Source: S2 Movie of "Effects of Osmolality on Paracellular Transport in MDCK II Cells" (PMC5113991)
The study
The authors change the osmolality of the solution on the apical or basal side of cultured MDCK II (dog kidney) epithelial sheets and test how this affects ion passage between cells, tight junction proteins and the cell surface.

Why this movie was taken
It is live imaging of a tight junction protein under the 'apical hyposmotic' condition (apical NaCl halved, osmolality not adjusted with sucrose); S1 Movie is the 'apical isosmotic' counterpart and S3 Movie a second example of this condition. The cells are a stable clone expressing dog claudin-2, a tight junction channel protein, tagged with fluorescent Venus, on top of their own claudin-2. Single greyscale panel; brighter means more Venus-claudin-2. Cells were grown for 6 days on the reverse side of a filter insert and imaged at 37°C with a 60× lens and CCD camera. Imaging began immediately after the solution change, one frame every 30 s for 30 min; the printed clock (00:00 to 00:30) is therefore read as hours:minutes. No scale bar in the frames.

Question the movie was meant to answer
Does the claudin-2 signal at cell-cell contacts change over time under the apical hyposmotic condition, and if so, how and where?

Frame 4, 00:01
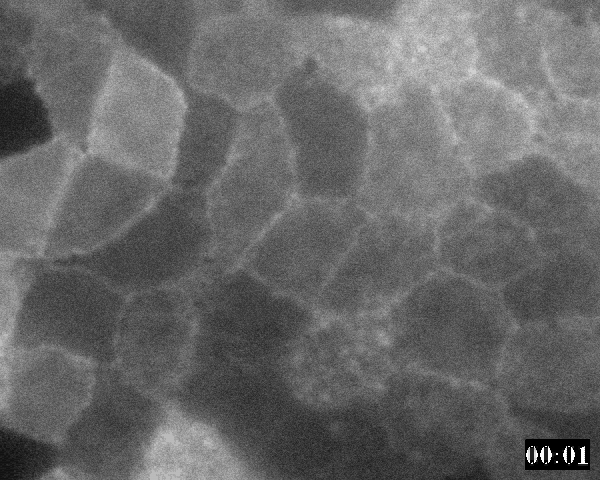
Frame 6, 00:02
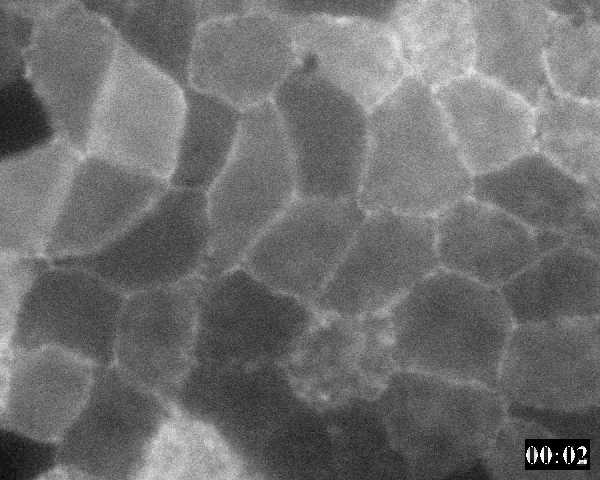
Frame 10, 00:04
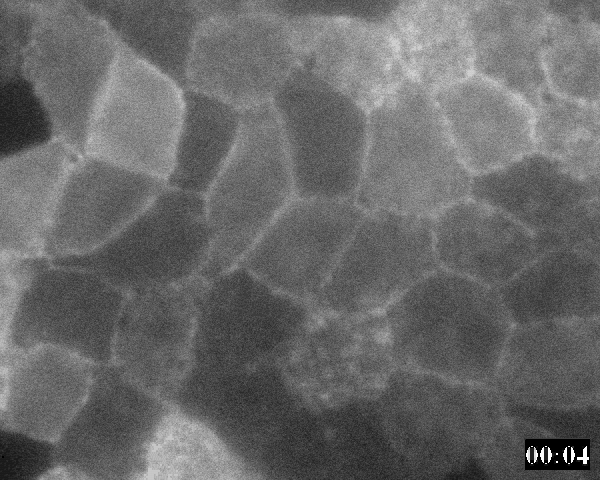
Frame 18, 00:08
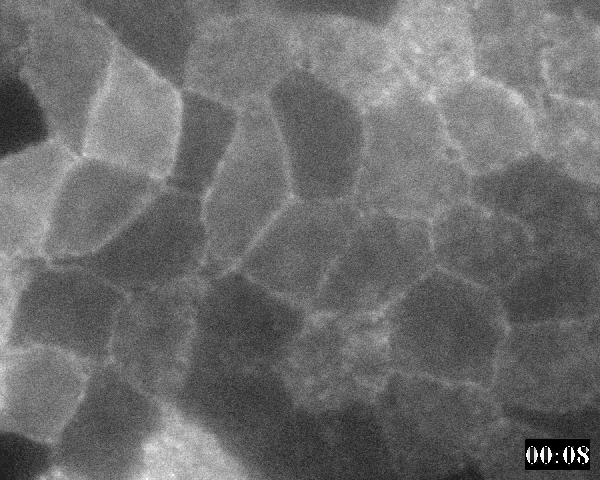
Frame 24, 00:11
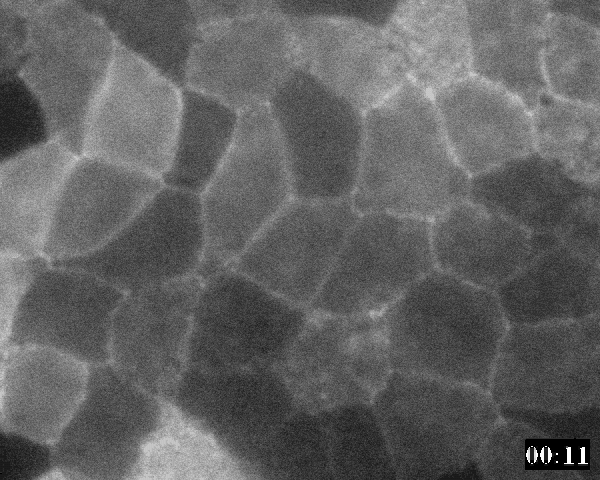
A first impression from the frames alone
Small Venus-claudin-2-poor spaces open and close asynchronously while the junction network stays continuous. Frames show dark rounded spots appearing at the elongated cell's tip (about frames 2-9), beside the rounded cell (about 16-18, then about 18-38), at the notched cell (about 34-54) and at the lower left (about 44-55). Each closes without a visible break in the neighbouring claudin-2 line. Known physiology: the imposed gradient drives water from apical to basal. Inference: water entry locally outruns drainage or membrane tension, giving reversible pockets or inward blebs that act as local pressure relief. Different sites fill and empty at different times under a presumably steady gradient, so a local threshold is likelier than a sheet-wide swelling state. Vacuoles and depth changes are not excluded.

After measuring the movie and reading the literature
Water-gradient blebs at cell contacts, already reported
When the fluid above a kidney-cell sheet is diluted, small round dark spots swell and mostly vanish at different times along the cell borders (4 measured sites in this movie, 3 in its sister movie), which the paper itself reports and plots, partly from one of these same cells.

Fluid on the apical face was diluted, so water is drawn from apical to basal. The first reader saw dark round spots opening and closing at separate contacts under an unbroken junction line. The spots are real; the unbroken line is not established.

At the tip of the elongated cell a spot forms by frame 2 and fades over minutes. At the corner right of the rounded cell one peaks near frame 29 and has closed by about 37; at the notched cell one lasts roughly frames 42-52; a fainter one sits at the lower left around 45-55. All 4 measured S2 spots close. Three exceed nearly all of 3000 random sites; the lower-left one is weaker, and a fifth site could not be measured. Whole-field drift is small and smooth. I did not measure the claudin-2 line, and by eye it is dim or interrupted at two sites while a spot is present.

The sister hyposmotic movie shows three more spots; two close and one is still open at the end. In the isosmotic control I saw none in the frames sampled. A round-spot detector agrees at high thresholds (control 0 or 1), but at the lowest it counts 37 in the control against 35 in the sister movie, so control absence rests mainly on eye and strict thresholds in one lower-contrast movie. One bright Lifeact transient at a contact fits an actin-containing bleb.

The paper already reports this: low-signal circular structures at contacts that grow to 1-3 um and vanish in 30 s to minutes. Fig 5B top matches frames 1-7 of this movie and this rounded cell; its lower row shows the sister-movie spots. Electron microscopy shows blebs beside the tight junction and globular bodies at contacts. The authors suggest water movement across junction strands and find no blebs without claudin-2. Their review adds water accumulation between strands.

What is left is interpretation. Timing differs between sites, but so few events cannot separate a threshold from random independent ones. Pressure, fluid content and depth are untested. The inward-pocket idea is mixed: 4 of 7 spots are darker than everything sampled around them and 3 are not, while fixed blebs mostly stand apically.

Verdict: real spots, and already the main message of the movie. Little is new.

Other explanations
Not mutually exclusive. 1) Inward or intercellular fluid pockets, about 25% for at least some spots: for, 4 of 7 measured spots (tip, rounded-right, lower left, S3 A) are darker than every sampled point of their surrounding ring; against, 3 of 7 are not (notch equals its dimmest neighbour, S3 B and C are brighter than theirs), and most blebs in the EM stand apically. Depth untested. 2) Cytoplasmic vacuoles, about 10%: for, S3 A is a round hole inside one cell; against, most spots touch contacts. 3) Shadow or lensing by an apical bleb, about 15%: plausible because cells grow on the reverse of the filter; untested. 4) Focus or drift artefact, under 5% for the strong spots: small smooth shifts, local appearance; the lower-left spot is the least secure. 5) Pressure relief with a local threshold, about 7%: nothing here measures pressure or threshold.

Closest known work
Nearest: PMC5113991 (opened; the source): same movie, same spots, same water-flow explanation. Left over: only the explicit remark that sites differ in timing, and untested threshold and relief ideas. PMC6678979 (opened, passages; review): bleb formation between TJ strands under osmotic gradients in toad bladder (citing Wade 1973, not opened) and in MDCK II cells, with water accumulating between strands of unequal permeability, close to 'entry outruns drainage'; no live timing. PMC10656516 (opened, passages): hydraulic blisters at adhered lipid membranes under osmotic stress, locally relaxing pressure; vesicles, not epithelium. PMC9944300 (opened, passages): giant vacuoles as inverse blebs under a pressure drop; endothelium, basal side, model.

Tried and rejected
Difference-of-Gaussians detector: 364 dark and 457 bright in S2, 69 and 106 in S1, 108 and 133 in S3; bright exceeds dark everywhere, so it reads drift and focus, and was discarded. Ring detector: finds known spots, but S2 counts include drift and dim patches, and at 0.06 it gives S1 37 against S3 35; it supports absence in S1 only at 0.08-0.10. Darker-than-all-neighbours test: 4 of 7 pass, 3 of 7 fail. Trace left of the rounded cell unusable. Junction continuity was not measured. A search for reversible hydraulic fracture in epithelium found nothing relevant.

